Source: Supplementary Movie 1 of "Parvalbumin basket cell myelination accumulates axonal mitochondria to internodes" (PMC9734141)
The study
The authors label mitochondria in parvalbumin-expressing (PV+) basket cells, inhibitory neurons whose axons are myelinated in some stretches and bare in others. They ask how myelin relates to where axonal mitochondria lie and how they handle calcium.

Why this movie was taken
It is part of the two-photon calcium imaging in acute slices of somatosensory cortex from PV-Cre; Ai14 mice; this is a control axon (normal diet). A virus puts the calcium sensor mt-GCaMP6f in the mitochondria of PV+ cells. One cell was patched and made to fire about 100 action potentials by a 700 ms current step. The single strip is a heatmap of the mitochondrial calcium signal along the axon: dark blue is low, through cyan and yellow to red, high (colour bar at right). The imaged stretch includes a branch point, an unmyelinated part and a part under myelin, identified afterwards by MBP staining; none is marked in the frames. Such recordings were made at about 20 Hz; no clock, stimulus mark or scale bar is shown.

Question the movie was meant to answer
Does mitochondrial calcium change when the neuron fires, and if so, when and where along the axon?

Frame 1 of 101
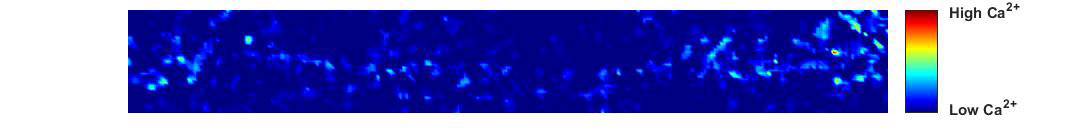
This is the axon of a PV+ basket cell, a fast-spiking inhibitory neuron, with mitochondria spaced along bare and myelinated stretches. When such an axon fires, each spike can open voltage-gated calcium channels where they are present in its membrane. From other neurons it is known that mitochondria near the entry sites take up some of this calcium through the uniporter, pulled in by their negative matrix potential. In the matrix, calcium can stimulate dehydrogenases and so match ATP production to the cost of pumping ions after firing; slower exchangers then export it. Here mt-GCaMP6f reports matrix calcium, and a train of about 100 spikes will test which mitochondria respond. Myelin could matter because it covers membrane where calcium might otherwise enter, while branch points and bare segments may load more.

For now the axon appears to be at rest: the sensor signal sits near the bottom of the scale almost everywhere, with no coordinated rise along the axon. Small, scattered specks are denser toward the two ends, and a few reach intermediate or higher values. They may include mitochondria with slightly higher resting calcium, but many are probably detector noise in a dim signal, so one frame cannot assign them to individual organelles. Without a stimulus mark, I take this as the pre-firing baseline.

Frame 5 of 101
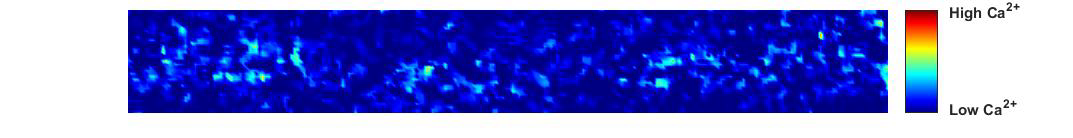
The axon's mitochondria still look unloaded: most of the stretch remains near the bottom of the scale, and no mitochondrion holds a raised mt-GCaMP6f signal from frame to frame. At about 20 Hz this interval lasts only some 0.2 s. Matrix calcium is usually exported over seconds, and mitochondria travel far too slowly to jump between these positions, so specks that vanish and reappear elsewhere are mostly noise. This strengthens the earlier doubt about reading single specks as organelles. They do recur along a loose, curving band, which is probably the axon's course, where the dim sensor sits.

In the latest frame, weak signal is more widespread and several patches toward one end are stronger. That could be the first uptake after spiking begins, but the faint signal also rises away from the band, and one frame is within reach of flicker. Real uptake should persist and build at the same places.

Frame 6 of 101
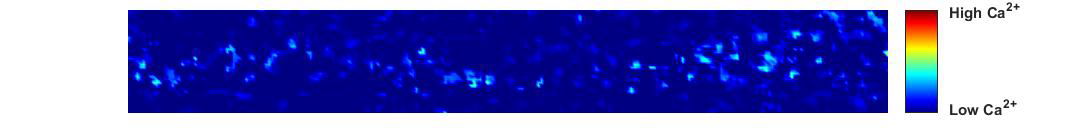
The axon's mitochondria still appear to be at rest, and the possible first uptake raised in the last note did not hold. One frame later, about 50 ms at the stated rate, the stronger patches toward one end have shrunk or vanished instead of building at the same places, and the faint widespread signal has fallen along the whole stretch. A loaded matrix could hardly do this: its exchangers usually take seconds to export calcium, and GCaMP6f itself needs longer than one frame to release calcium and dim. A fall that also includes the area beside the axon fits detector noise better than organelles unloading together.

The remaining specks lie mostly along the same loose band, as expected if they come from sparse, dim sensor in resting mitochondria. Flicker this large means that a real response to firing must outlast several frames and recur at fixed sites.

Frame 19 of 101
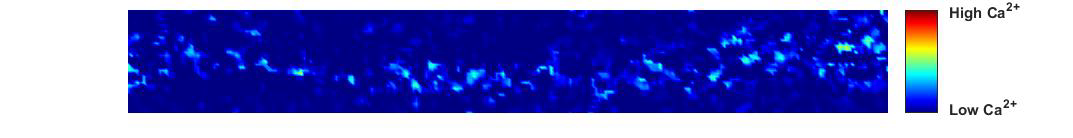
The mitochondria in this axon still hold their calcium near resting level. Over about 0.65 s at the stated rate, the mt-GCaMP6f signal brightens and fades along the axon with no net climb. The brightest spots, including a pair toward one end in the latest frame, were not held at those sites in the frames before.

This interval is nearly as long as the 700 ms train. If spiking had begun early in it, mitochondria near calcium entry sites would probably be loading by now, so the train probably has not started or is only just beginning. Delayed uptake could look the same.

A group of specks midway along the axon keeps returning at roughly the same place, more than chance flicker would suggest. It probably marks one or more resting mitochondria with enough sensor to be seen, rather than a response. Signal along the axon's course is slightly more continuous now, but still within the earlier fluctuation.

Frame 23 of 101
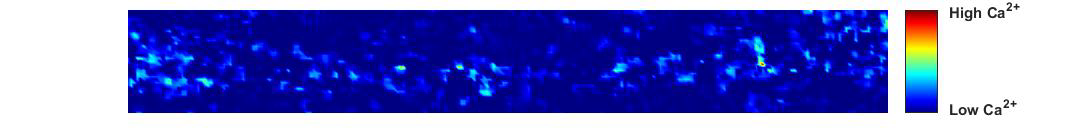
The mitochondria still show no clear response to firing. Over about 0.2 s at the stated rate, the mt-GCaMP6f signal reaches higher peaks near both ends of the axon than in the previous frame, but none of these peaks is held. One site near one end brightens, nearly disappears in the next frame, brightens again and is only moderate now. A matrix filling through the uniporter should rise and stay raised across these 50 ms steps, because export and sensor dimming are both slower than that.

The return to nearly the same place suggests a real mitochondrion there with enough sensor to be seen, its dim signal made jumpy by noise. The group midway along the axon also keeps reappearing without getting stronger. The end regions may simply hold more labelled mitochondria, so their brighter flicker does not yet show that calcium enters there. Uptake too small to stand out from this noise remains possible.

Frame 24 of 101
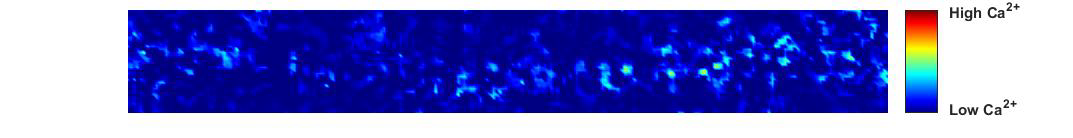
The axon's mitochondria still show no definite calcium uptake, although the stretch between the midpoint and one end now deserves watching. In about 50 ms at the stated rate, several spots there reach intermediate mt-GCaMP6f signal, mostly at sites that were dimmer a frame ago. The strongest spot of the last frame, in the same half, has faded. At the opposite end, patches dim or disappear, too fast for matrix calcium export and sensor unbinding, so that loss is most likely noise.

A shift of signal toward one half is what local loading would look like if calcium entered mainly there, for instance along bare membrane. One frame cannot separate that from flicker, and myelin is not marked here. The midway group is still present but no stronger, which fits resting mitochondria. If the new spots are real uptake, they should stay and brighten over the next few frames.

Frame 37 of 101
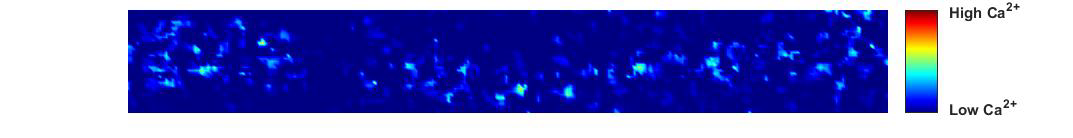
The mitochondria still hold resting calcium, and the possible loading in one half of the axon is not supported: its intermediate spots had faded about 0.1 s later and did not build. Over the full interval, about 0.65 s at the stated rate, the mt-GCaMP6f signal brightens briefly in different places. A patchy rise between one end and the midpoint does not last, and a high spot near the midpoint, the strongest there so far, is gone again within about 0.1 s. Matrix export and sensor dimming are both too slow for such losses, so these are probably noise peaks.

The signal tends to fall into three groups, one at each end and one midway, with dimmer stretches between. This probably reflects where labelled mitochondria lie or stay in focus, rather than where calcium enters. Firing may not have begun, or any uptake may still be too small or delayed to see.

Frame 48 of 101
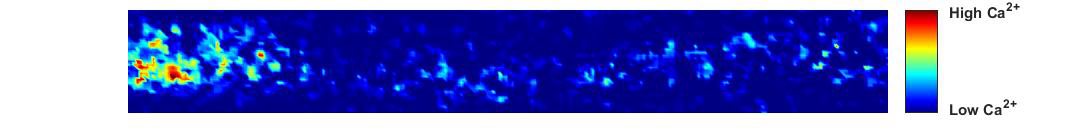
Mitochondria at one end of the imaged axon have probably begun to take up calcium, the first change here that looks like a response to firing. Over the last four frames or so, about 0.2 s at the stated rate, the mt-GCaMP6f signal at that end grows from scattered specks into broad, merging patches, several near the top of the scale. Single spots still jump between frames, but the region as a whole gains signal, unlike the earlier flicker.

The midway group and the opposite end stay within their earlier range. Spikes should cross this whole stretch within milliseconds, so conduction delay cannot explain the difference. More likely, calcium channels admit more calcium at this end, perhaps at bare membrane or the branch point, and nearby uniporters pass it into the matrix. Denser labelling is an unlikely explanation, because the resting signal at the opposite end was about as strong. A local focus shift is possible. True loading should persist over the coming frames.

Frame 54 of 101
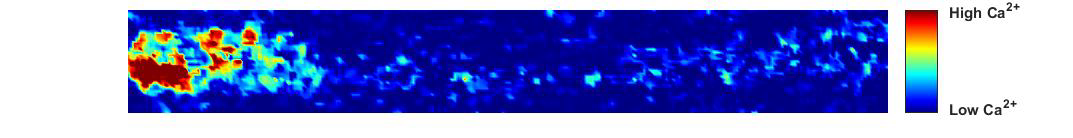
The mitochondria at the responding end keep accumulating calcium, which confirms the uptake suspected in the last note. Over about 0.3 s at the stated rate, their mt-GCaMP6f signal builds at the same sites, from merging patches to a solid block at the top of the scale, with a second strong cluster beside it. This sustained climb fits uniporters taking up calcium from successive spikes faster than exchangers remove it, so the train is probably still running or only just over. With the scale saturated, further loading there would be hidden.

The responding zone covers roughly the first quarter of the stretch. Its outer part fills in more weakly, and its edge hardly advances. That edge meets a short stretch where resting signal was already faint, so few labelled mitochondria mark exactly where loading stops. The midway group beyond this gap rested at about the same signal as the zone's outer part, yet it stays within its earlier flicker. This argues against a calcium wave travelling along the axon and for entry confined to this end, possibly the branch point or bare membrane. The mitochondria farther along may be under myelin.

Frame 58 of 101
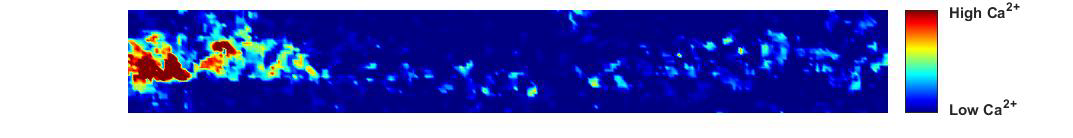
The mitochondria at the responding end probably reach their highest load in this interval. The core's saturated mt-GCaMP6f area grows to its widest two frames before the latest, about a third larger than at the start of the interval. It then drops by some 40% and stays smaller for both remaining frames. Uptake and export may therefore be near balance, with net filling over; two frames are too few to call the drop export. The neighbouring cluster weakens sharply and is strong again one frame later, too fast for matrix export and reloading, so this is probably noise or a brief focus shift.

The responding zone still ends about a quarter of the way along. Separate matrices do not share calcium, and parvalbumin and other cytosolic buffers probably limit its spread from the entry sites. An unchanging boundary fits local influx, though sparse labelling just beyond it leaves its exact place uncertain. Farther along, mitochondria show only brief, scattered peaks, with no delayed response so far.

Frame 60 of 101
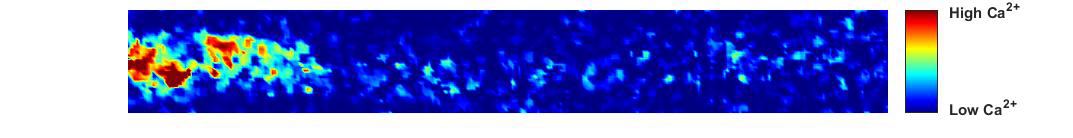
The mitochondria at the responding end remain loaded but gain no further calcium. Over about 0.1 s at the stated rate, the core still reaches the top of the mt-GCaMP6f scale, but its saturated area stays well below the maximum of about 0.2 s ago and is smaller and more broken in the latest frame. The neighbouring cluster brightens over the same steps, so a start of calcium export cannot yet be told from flicker.

Uptake became visible about 0.8 s ago. The climb from there to the maximum lasted about 0.6 s, close to the length of the 700 ms train, so firing has probably just ended. The coming frames should show how long the matrix holds its calcium.

The responding zone still stops about a quarter of the way along. Beyond it, faint specks are more widespread, but they also appear beside the axon and do not stay at fixed sites, so they are probably noise rather than delayed uptake.

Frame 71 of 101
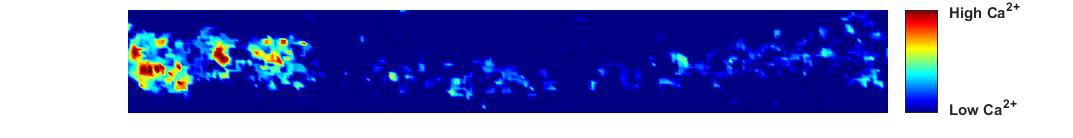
The mitochondria at the responding end are still loaded but have probably begun a slow net release of calcium. Uptake became visible about 1.3 s ago at the stated rate, so the 700 ms train has probably ended and the matrix is holding calcium beyond it. Averaged over the interval, the core's mt-GCaMP6f rise is about 85% of its level around the maximum, and saturation may hide a larger loss. In the latest frame the core breaks into small peaks, but the background beside the axon falls too, so that single drop is not all calcium.

The neighbouring mitochondria average about 60 to 80% of their earlier rise, the nearest losing most. They swing up and down together about every 0.27 s, as the same sites did more faintly before firing, so the swings probably come from slight movement in and out of focus; the decline shows only across whole swings. Signal farther along does not fall, which argues against bleaching. The zone resolves into about three clusters, probably distinct mitochondria or small groups. Its outer edge has not moved, and there is still no delayed uptake beyond it.

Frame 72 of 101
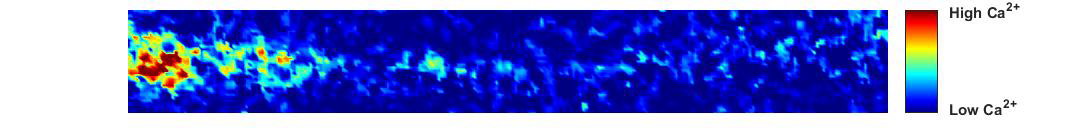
The mitochondria at the responding end still hold much of their calcium, and this one frame does not overturn the slow release suspected in the last note. About 50 ms later at the stated rate, the core again shows a broad patch at the top of the mt-GCaMP6f scale. A matrix could hardly refill this fast after firing has ended, so the previous frame's sharp break-up was mostly noise and a lower background, which now rises along the whole strip, including beside the axon. Even so, the saturated area remains smaller than it usually was just after the maximum.

Against that raised background, the second cluster loses its peak and the third weakens in places, within the swings they have shown before. Faint signal now bridges the zone's outer edge toward the midpoint. It could be weak uptake in the next mitochondria, but a general rise in background explains it as well. Net export has to be judged from a decline held over many frames.

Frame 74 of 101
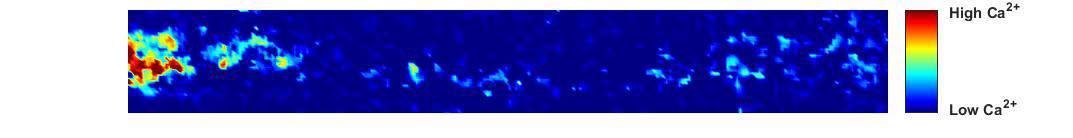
The mitochondria at the responding end still hold much of their calcium, and about 0.1 s at the stated rate is too short to show further release. Their core keeps mt-GCaMP6f signal at the top of the scale in both frames, even as the background beside the axon falls. Raised background therefore cannot account for the core signal, which fits a matrix that exchangers empty slowly.

The neighbouring clusters drop to about half their previous signal in one step and stay low for both frames, with only a small peak returning. Export could hardly remove so much in 50 ms, and they have dipped together at regular intervals before, so slight movement out of focus probably explains most of it.

The faint bridge beyond the zone's outer edge is gone, so the weak uptake considered there in the last note is not supported; it was probably background. With that background low, the remaining signal farther along falls mostly in the midway and far-end groups seen before firing. These probably mark labelled mitochondria that are near rest, although small responses could still be lost in the noise.

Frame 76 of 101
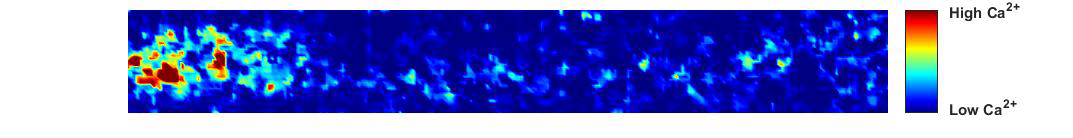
The mitochondria at the responding end still hold raised calcium about 1.5 s after uptake became visible, with no renewed loading over this 0.1 s or so. Their core mt-GCaMP6f signal first consolidates into a solid patch at the top of the scale, then breaks into smaller peaks one frame later. Such break-ups reverse within a frame, so neither step is export in itself. Even the consolidated patch, however, covers less than half the area saturated at the maximum, which fits slow net release under the flicker.

The neighbouring cluster does the opposite, reaching the top of the scale only in the latest frame. New uptake there would need fresh calcium entry, which is unlikely if the train has ended, and this is another of its regular upswings. Signal moving from core to neighbour is also not calcium passing between organelles, since their matrices are separate.

The zone's outer edge stays put. Faint specks are more widespread beyond it, but also beside the axon, so they do not show delayed uptake in the farther mitochondria.

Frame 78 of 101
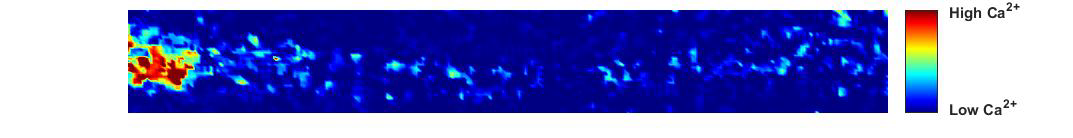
The core mitochondria at the responding end still retain much of their calcium: within about 0.1 s at the stated rate, their broken mt-GCaMP6f peaks merge again into a compact patch at the top of the scale. The break-up in the last note was therefore not a sudden loss, and this patch stays strong while the background beside the axon falls. Averaged over the last eight frames, though, the core's rise is only about three quarters of its level around the maximum, as slow export would produce.

The neighbouring clusters lose ground more visibly. The second drops from its peak to weak signal over two frames, and the third fades to scattered specks in the latest frame. Most of the second cluster's loss came in one 50 ms step, too fast for matrix export, so noise, movement and the lower background explain much of it. Across whole swings, however, both now average only about half of their earlier rise, so these mitochondria are probably emptying too.

Mitochondria farther along still show only faint, shifting specks in the groups seen before firing, with no delayed uptake.

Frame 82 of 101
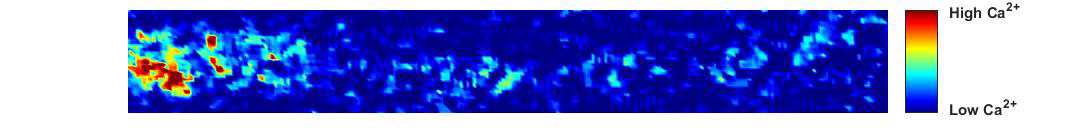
All the mitochondria at the responding end still hold raised calcium about 1.8 s after uptake became visible, but less than at the maximum. The neighbouring clusters had not emptied at the last dip: their mt-GCaMP6f signal returns within one frame, about 50 ms at the stated rate, and stays above that low for the next three, with peaks that shift position each time. Reloading is unlikely if firing has ended, so the depth of the dip was probably noise and slight movement. Yet even over this upswing they average only a little more than half of their earlier rise, which supports slow, partial export.

The core reaches the top of the scale in every frame, but over a smaller, more broken area than at the start of this interval. Its average is about two thirds of the maximum, in line with the gradual decline before.

The loaded zone still ends about a quarter of the way along. In the latest frame the midway group brightens, but so does the background beside the axon, so this is not yet evidence of delayed uptake there.

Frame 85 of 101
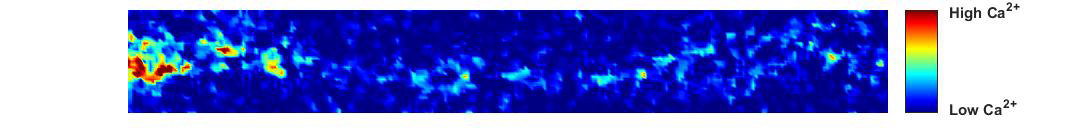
The core mitochondria at the responding end still hold raised calcium about 2 s after uptake became visible, while slow export probably continues. Over some 0.15 s at the stated rate, their mt-GCaMP6f signal gathers into a solid patch at the top of the scale, then breaks up and shrinks again in the latest frame. These swings are too fast to be calcium movements. Beneath them, the average over the interval is about two thirds of the level at the maximum, so the core has lost calcium gradually.

The neighbouring clusters fall to weak signal for two frames and regain peaks in the third. Matrices that had truly emptied would need new calcium entry to refill, so these have kept some calcium, read through noise and their regular swing.

Toward the opposite end, one spot climbs high for a single frame and is gone 50 ms later, too brief for uptake followed by export. The midway brightening seen last time also faded at once. Calcium loading therefore remains confined to the first quarter, with no delayed response detectable beyond it.

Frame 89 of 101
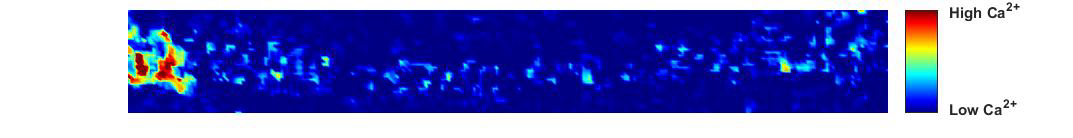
The core mitochondria at the responding end still hold a large part of their calcium about 2.2 s after uptake became visible. Over some 0.2 s at the stated rate, their mt-GCaMP6f signal reaches the top of the scale in every frame. It splits into two peaks only in the latest one, when the background beside the axon also falls. Averaged over the last nine frames or so, the core's rise is about two thirds of its level at the maximum. This slow, partial loss well beyond a 700 ms train fits exchangers that empty the matrix far more slowly than the uniporter filled it.

The neighbouring clusters keep scattered peaks for three frames, then drop to weak specks. Most of that last loss takes one 50 ms step and coincides with the lower background, so it is not export in itself. Across whole swings, though, they average under half of their earlier rise, so they have probably lost a larger share than the core appears to, although saturation hides part of the core's loss.

Toward the opposite end, intermediate spots appear at different places in each frame, so those mitochondria still show no delayed uptake.

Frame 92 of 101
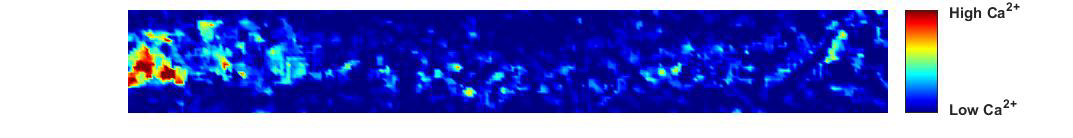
The mitochondria next to the core have kept some calcium too, so the one-frame drop in the last note was not complete emptying. Over the next three frames, about 0.15 s at the stated rate, their mt-GCaMP6f signal returns as broader patches with a few high peaks. Refilling would need new calcium entry, which is unlikely this long after a 700 ms train. More likely, these matrices stayed partly loaded and flicker hid them, and a higher background adds to the latest, widest patches. They remain well below half of their earlier rise.

The core reaches the top of the scale in every frame about 2.3 s after uptake became visible, but only in small, shifting pieces rather than the solid block seen during loading. Its average has fallen to little more than half of the maximum, which continues the slow export.

Near the opposite end, a short streak brightens in the latest frame only, so delayed uptake there is not shown.

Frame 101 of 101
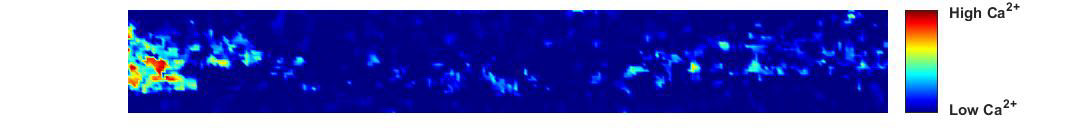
The core mitochondria at the responding end still hold raised calcium as the movie closes, about 2.8 s after uptake became visible, but slow export has removed a good part of it. Over the last 0.45 s or so at the stated rate, the core's mt-GCaMP6f rise averages just under 60% of its level at the maximum, and its top-of-scale area has almost gone in the last frame. It is already smaller when the background beside the axon is high, so lower background alone does not explain that. Parts of the core that were never saturated have also fallen to about half.

The neighbouring clusters average about 40% of their earlier rise. They still broaden and fade within a few frames, so the final dimming is partly flicker. Farther along, spots never persist at one site, and the signal there has not declined, which argues against bleaching.

The axon therefore shows clear, long-lasting loading confined to its first quarter, with recovery under way but incomplete. This fits fast local uptake and slow export, probably near a branch point or bare membrane, with myelin limiting entry elsewhere. Without MBP staining, the frames alone cannot confirm that.

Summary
When a PV+ basket cell fires, calcium entering its axon can pass through the uniporter into nearby mitochondria. There it can boost ATP production before slower exchangers export it. Times assume 20 Hz.

For about the first 2.1 s, the mitochondria stayed near resting calcium, with only flickering mt-GCaMP6f specks (frames 1 and 24). From about 2.15 s (frame 44), mitochondria at one end loaded, and the core was largest at about 2.75 s (frame 56). This 0.6 s climb is close to the 700 ms train. In the companion cytosolic movie, the signal rises from frame 42 and starts to fall near frame 58. The loaded zone covered about a quarter of the stretch and its edge hardly moved, which fits local entry better than a travelling wave.

Calcium then fell slowly beneath strong flicker. By the last 0.5 s, the core's rise averaged just under 60% of its peak level and its neighbours' about 40%; saturation may hide more loss in the core (compare frames 56, 78 and 101). The fast swings of the neighbours recur about every 0.27 s, before firing too, so they are probably slight movement. Farther mitochondria showed no clear rise, and their steady signal argues against bleaching.

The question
Largely answered. Mitochondrial calcium clearly rises, and firing is the likely cause, but no stimulus mark or unstimulated control proves it. The rise starts at frames 44–48, peaks near frame 56 and outlasts a 700 ms train, with recovery about half complete at frame 101. Frames 1 and 24 give the baseline.

The response is confined to about the first quarter (frames 54–60). The frames do not mark the structures, but the authors' legend reports a significant response at the branch point and none under the myelin sheath, so the loaded end is presumably the branch point. Elsewhere there is only a faint lift, a few per cent of the core's rise. It is as large where few mitochondria are labelled, so it cannot be read as uptake. The midway and far mitochondria rested at signals like those of the loaded zone, so missing sensor is an unlikely reason for their silence.

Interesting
1. The loaded zone keeps a stationary edge, but it meets a short stretch with little resting sensor. The true boundary therefore lies somewhere between the zone and the silent midway group. Calcium entry may stop there: in pyramidal axons, calcium rises are largely restricted to nodes, though evidence on channels under myelin conflicts (PMC12440785). Uniporter content could differ instead. Imaging cytosolic and matrix calcium together, then staining for calcium channels and MBP, would separate these; ionomycin with calcium would check for working sensor beyond the edge.

2. The core seems to keep a larger share of its calcium than its neighbours. It may have loaded more, or its exchangers may be slower. Confidence is low to moderate: saturation hides part of the core's loss, and its unsaturated parts kept only about half. Longer recordings with a lower-affinity sensor, with and without NCLX block, would test this.

3. Mitochondria beyond the zone show no clear uptake, although spikes probably cross the whole stretch. Calcium there may stay below the uniporter's threshold, which MICU1 and MICU2, enriched in axons of cultured neurons, would raise (PMC13538658), perhaps helped by parvalbumin buffering. This is speculative. Longer or faster trains, averaged over trials, and parvalbumin or MICU1 deletion should reveal whether these mitochondria can be recruited.

